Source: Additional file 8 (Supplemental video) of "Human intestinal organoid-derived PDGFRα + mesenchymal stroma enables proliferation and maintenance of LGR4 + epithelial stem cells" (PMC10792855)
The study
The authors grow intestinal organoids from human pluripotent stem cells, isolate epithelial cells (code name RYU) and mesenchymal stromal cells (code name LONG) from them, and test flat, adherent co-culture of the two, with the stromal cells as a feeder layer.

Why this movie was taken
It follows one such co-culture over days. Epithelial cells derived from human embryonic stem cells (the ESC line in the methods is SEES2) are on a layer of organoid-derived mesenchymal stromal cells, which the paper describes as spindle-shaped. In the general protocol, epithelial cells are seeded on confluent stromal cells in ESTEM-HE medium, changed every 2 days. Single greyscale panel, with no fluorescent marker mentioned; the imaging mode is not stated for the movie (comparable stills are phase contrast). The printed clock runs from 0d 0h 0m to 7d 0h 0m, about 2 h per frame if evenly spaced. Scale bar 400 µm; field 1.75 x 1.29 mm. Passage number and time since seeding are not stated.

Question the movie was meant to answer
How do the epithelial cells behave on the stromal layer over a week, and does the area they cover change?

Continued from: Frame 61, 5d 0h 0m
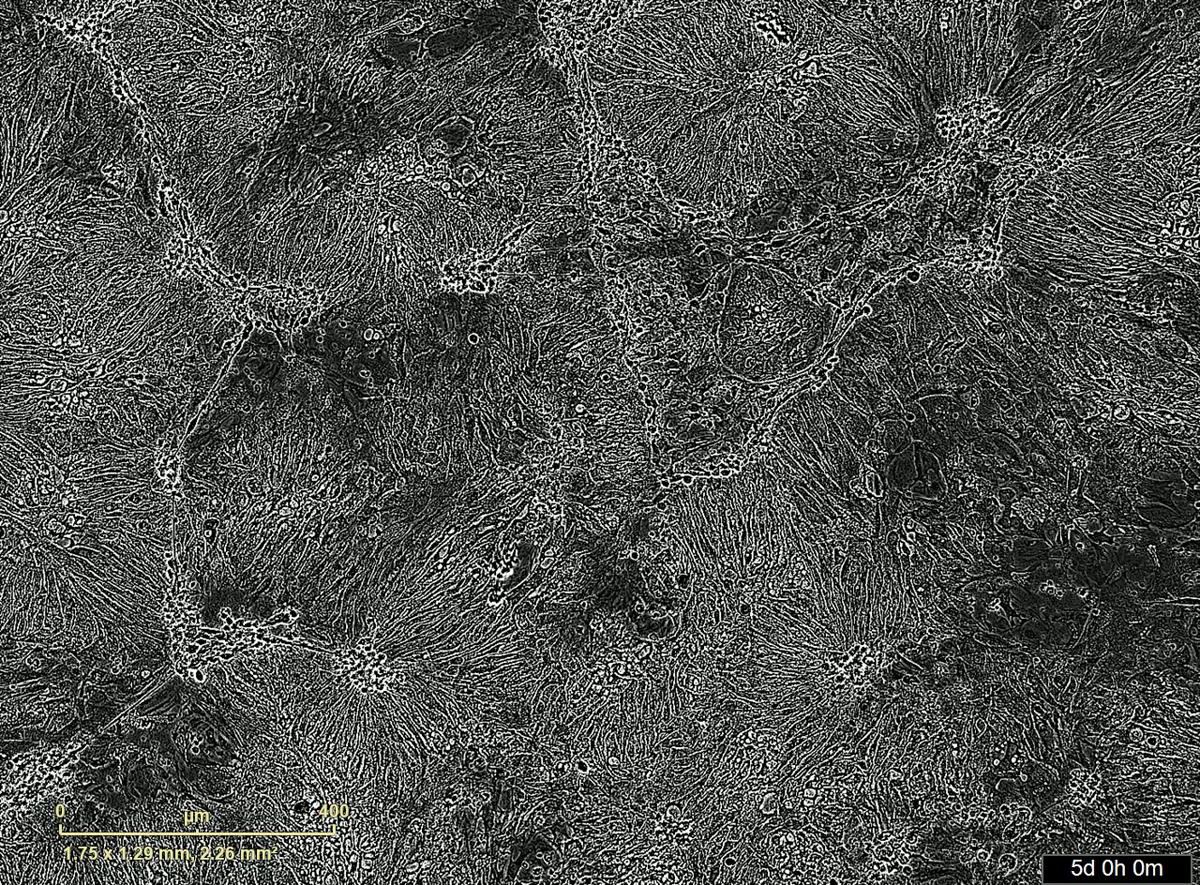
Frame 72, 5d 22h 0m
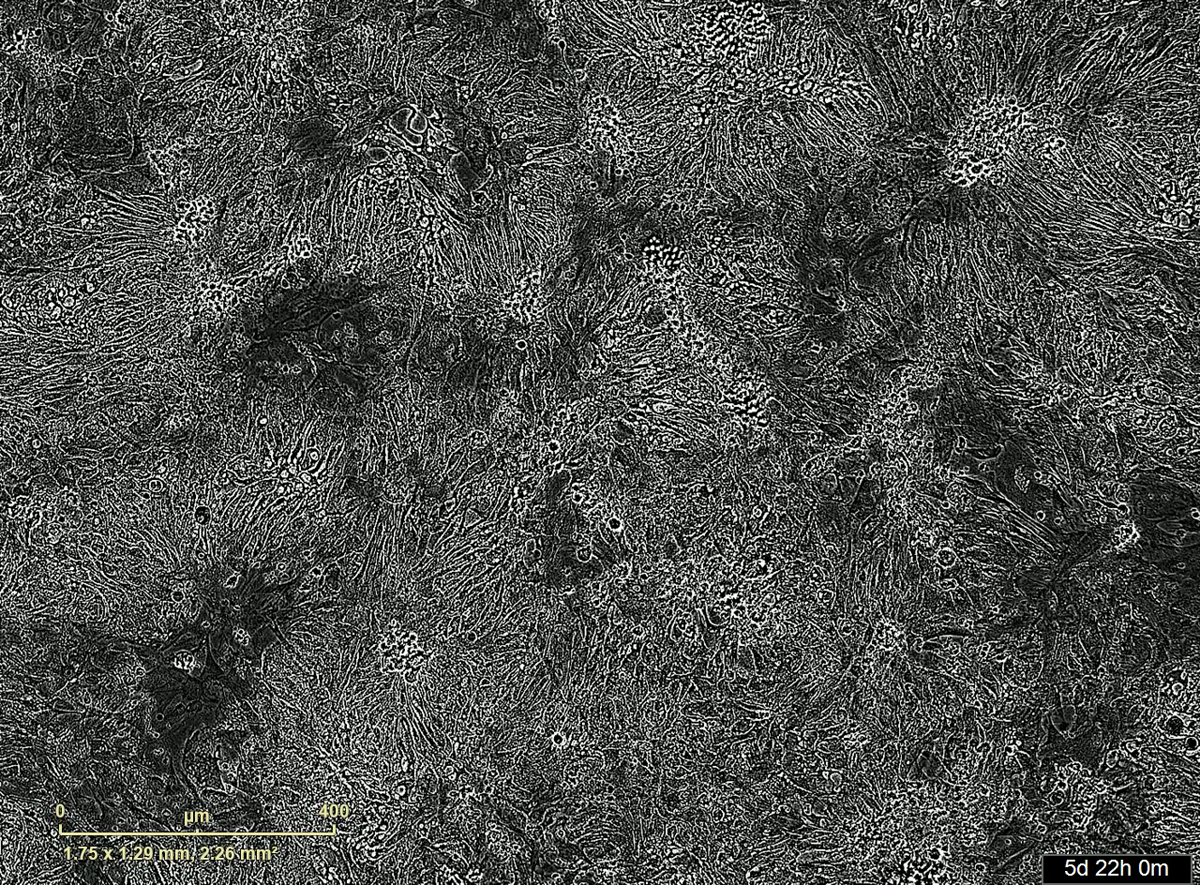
The epithelium has become almost continuous as the stromal network between the sheets fails. The left cord breaks into knots by 5d 4h. In the centre, cords converge on the late island, which loses its rim by about 5d 8h and merges with its neighbours by 5d 12h. The diagonal cord pulls straight, parts from the central knot by 5d 12h, then shortens toward the upper-right cluster and is absorbed by 5d 18h. That recoil, like the earlier one at the right, supports contraction, probably actomyosin-driven, rather than simple overgrowth. The long vertical cord breaks around 5d 14h and disperses. These cords contain many rounded cells, so piled-up epithelial cells may be mixed with stroma.

Knots are not permanent either: the lower-left one is densest from 5d 14h, extends to about 165 µm at 5d 20h and is gone by 5d 22h, leaving a dark zone with few distinct cells. So abrupt a loss of a still-dense clump suggests it detached, though dispersal is possible. With little open stroma left, epithelial cover is probably near its ceiling, and the remaining change is mostly internal rearrangement.

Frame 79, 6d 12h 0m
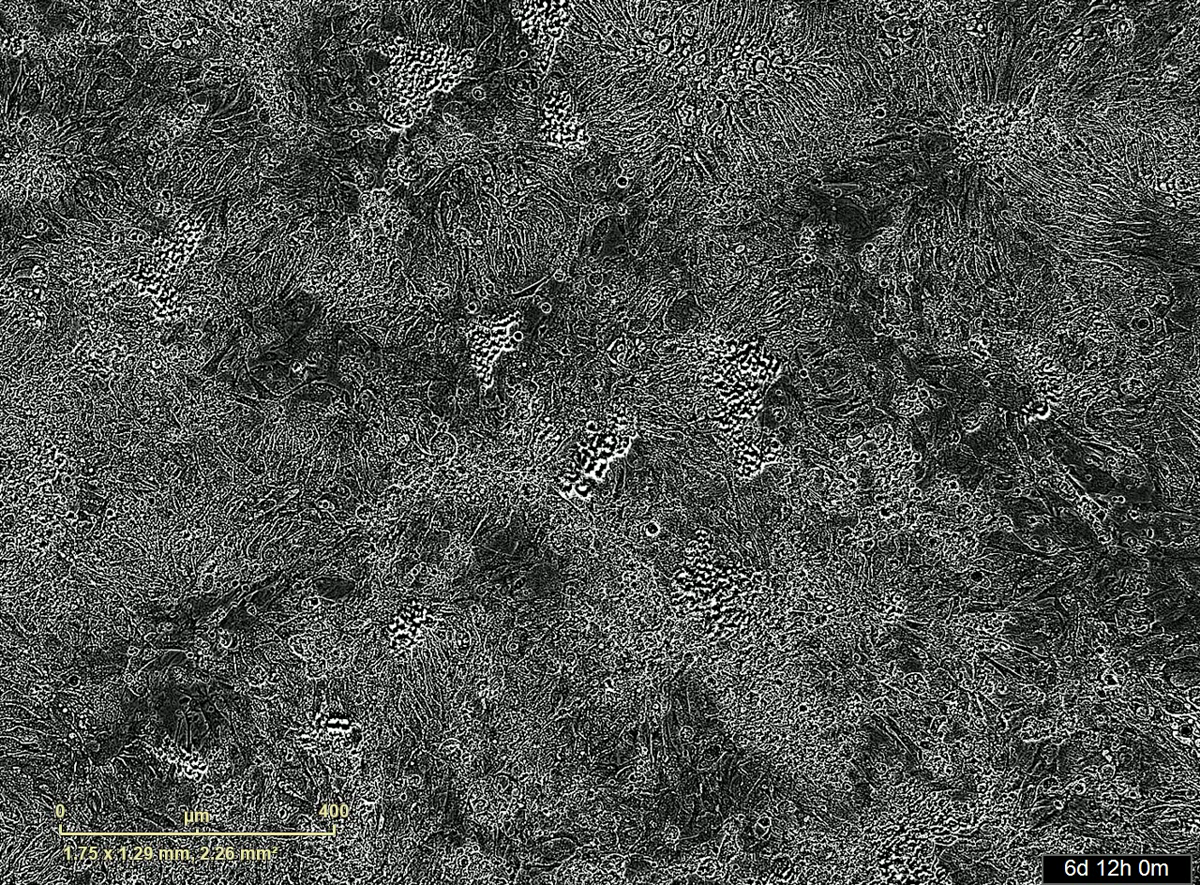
The near-confluent layer is now mainly reorganising internally, shifting from stretched sheets toward tightly packed cells and dense heaps. Radial texture gives way to fine granular texture over much of the left and centre: local cell alignment falls by about a fifth on the left, less at the upper right and hardly at the lower right. Fine-detail contrast stays steady, so loss of focus is an unlikely cause. Fused edges have probably stopped pulling outward while division continues to crowd the cells.

Cells or clumps still gather locally. The central knot draws out a short diagonal cord by 6d 0h, which breaks by 6d 2h; an angular mass stands there from about 6d 6h, reaching about 190 µm long. From 6d 6h similar sharply bounded heaps appear across the layer, together covering about 2% of the field at 6d 12h, and several stay in place for 4–6 h. They could be retracted stroma, multilayered epithelium or loosely attached clumps on top; staying put argues against freely floating debris. The upper-right cluster instead loosens from about 6d 2h, so its compaction can reverse.

The left and lower-left dark zones shrink and fill with texture, arguing that they are repairable thin areas. A diagonal band of elongated cells persists at the right, probably stroma, so epithelial cover may still be incomplete.

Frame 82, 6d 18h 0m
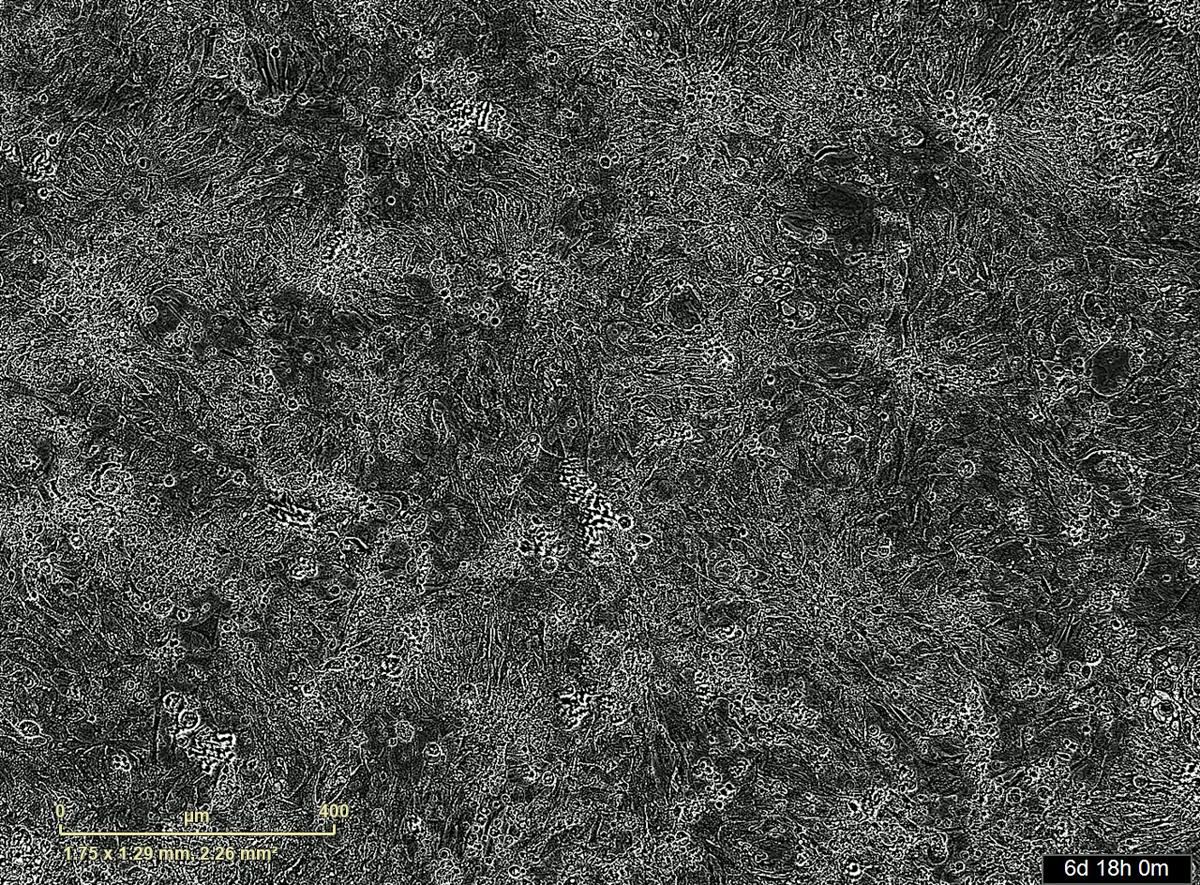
The near-confluent layer abruptly loses most of its dense heaps, so they were never a lasting consolidation. The central angular mass softens by 6d 14h but is still there at 6d 16h, and the heap below it remains compact until then; by 6d 18h only remnants of the first are left and the second is gone from that place. Heap cover drops roughly threefold in this one step. The whole field shifts by about 30 µm in the same step and resembles the frame before it unusually little, as if the culture had been handled, perhaps for a medium change. Weakly attached clumps dislodged by flow would explain the simultaneous losses better than contracted cells relaxing back into the layer. A few heaps lie elsewhere by 6d 18h, including one at the lower left about 140 µm long, but 2 h sampling cannot establish whether these were moved or are new.

Underneath, cell alignment stays low: radial texture shows around a few foci, mostly in the lower half, without a general return, so tension may persist locally within a packed layer. The diagonal band of elongated cells at the right is no longer distinct, but dark zones remain there. Rearrangement now dominates, with no clear further gain in epithelial area.

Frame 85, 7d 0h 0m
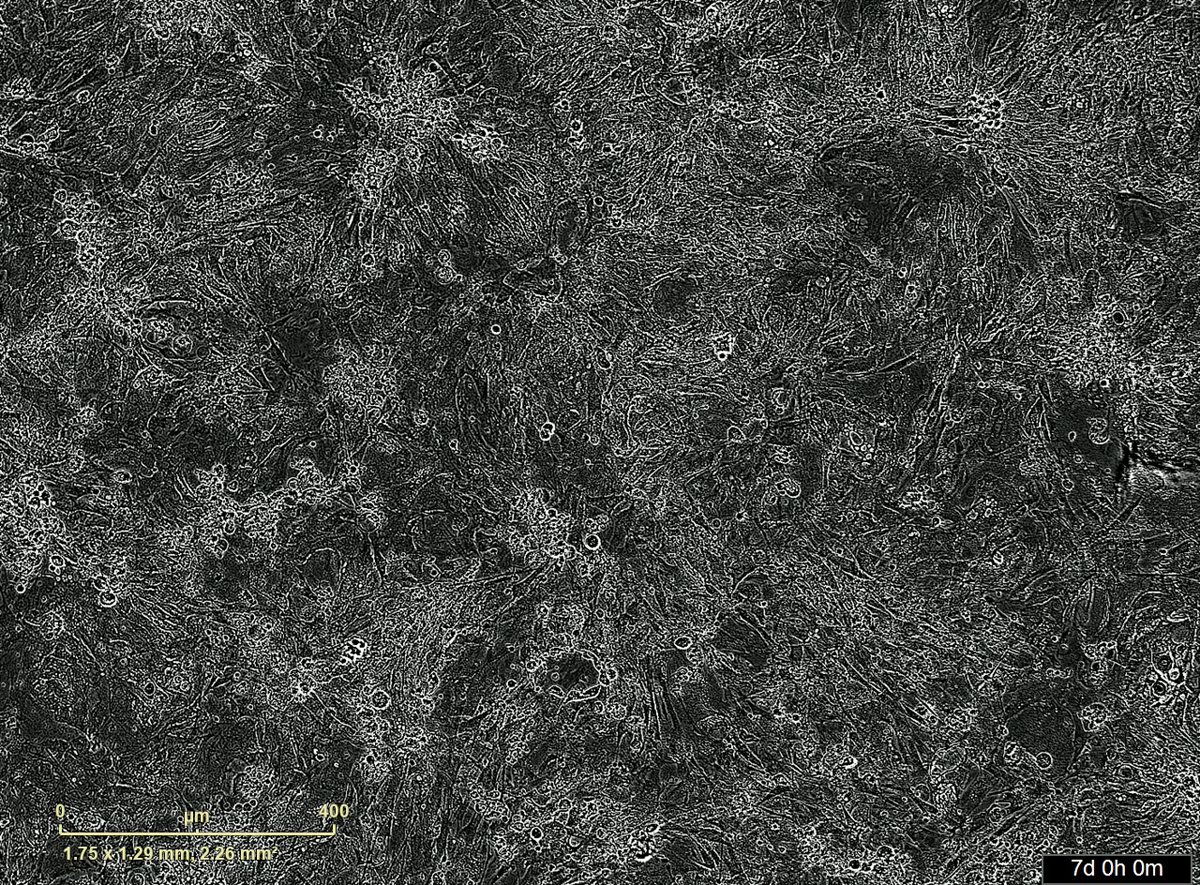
The epithelial layer ends the week nearly continuous, with its cells drawn toward several dense foci. Between 6d 20h and 6d 22h radial texture sharpens around foci in the upper left, at the left edge and near the centre, and it persists at 7d 0h; alignment rises in every quarter of the field. The upper-right cluster recompacts by 6d 20h, and straight strands lead into it at 7d 0h. Actomyosin contraction, in epithelium, underlying stroma or both, probably pulls neighbouring cells into alignment; the dark zones between foci, which widen from about 1% to 8% of the field, may be where the layer is stretched or thinned.

The sharpening comes in a single step, with a field shift of about 16 µm and some loss of fine contrast. The coarse heaps, which occupy different places at 6d 20h, are almost all gone by 6d 22h. Clearing of loose clumps, perhaps by a medium change, may therefore have uncovered tension already present in the layer, and a small focus change could enlarge the dark zones.

A sharp-edged feature at the right, seen only at 7d 0h, could be a tear or a lifted fold. Epithelial area shows no clear further gain: the week's expansion came from island spreading and fusion, probably with division.

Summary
Junction-bound epithelial cells spread over a stromal feeder layer, which in intestine supplies matrix and niche signals (PMC11426228; not tested here). At 0d 0h, scattered, probably epithelial islands sit on nearly confluent, aligned spindle cells. Their smooth rims suggest that cohesion exceeds spreading. Islands enlarge through 1d 20h, some losing their rims within hours as adhesion probably overcomes edge tension; division probably contributes. From about 2d 4h neighbouring islands fuse, forming a central sheet about 650 µm long by 2d 18h. By 3d 18h fusion links much of the field. At 4d 8h the epithelium dominates, and stroma between sheets is confined to narrowing corridors; one stromal cord has already straightened, parted and recoiled. The remaining corridors become cords and knots by 5d 0h, then break or retract, leaving a nearly continuous layer at 5d 22h. Afterwards the layer mostly rearranges: alignment declines as cells pack, and dense heaps appear from 6d 6h but are lost in abrupt steps at 6d 18h and 6d 22h, probably dislodged clumps. At 7d 0h cells again align toward dense foci and dark zones have widened, suggesting persistent tension.

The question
The epithelial cells spread as cohesive colonies, fuse, and displace or cover the visible stroma. Their area increases greatly: outlines by hand give about 3% of the field at 0d 0h, a quarter at 2d 18h and about three quarters at 4d 8h, with roughly half at 3d 18h; by eye it is nearly all by 5d 22h. Further gain is not evident by 7d 0h. The movie clearly answers whether apparent epithelial area changes, but only partly explains how. Cell identity rests on morphology, late boundaries are indistinct, stroma could persist beneath, and division cannot be separated from flattening. Without a feeder-free control, dependence on stroma is untested.

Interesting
1. Stromal cords behave as if under tension. One straightened by 4d 4h, then parted by 4d 8h with its end displaced about 70 µm; another parted by 5d 12h and shortened. Contraction may therefore help clear stroma between sheets. Moderately confident in tension, less in which cells generate it. Test with laser cuts, blebbistatin and separately labelled cell types.

2. Small islands lag, yet some spread late: the central one reached about 170 µm by 5d 0h before merging. Spreading may need a minimum cell number, proliferative cells or permissive local stroma. Confident in the lag, unsure of the cause. Test by seeding defined island sizes and tracking nuclei, EdU and stem-cell markers.

3. Radial alignment first centres on individual islands or stromal clusters, peaks around 5d 0h, falls by about a third by 6d 16h, then partly returns around dense foci at 6d 22h. The foci could be contractile centres or early mesenchymal-epithelial aggregates; low confidence, since the elongated texture could be epithelium or underlying stroma, and the late return coincides with clearing of loose clumps and a shift of the field. Test with traction-force microscopy and confocal E-cadherin, vimentin and phospho-myosin staining.

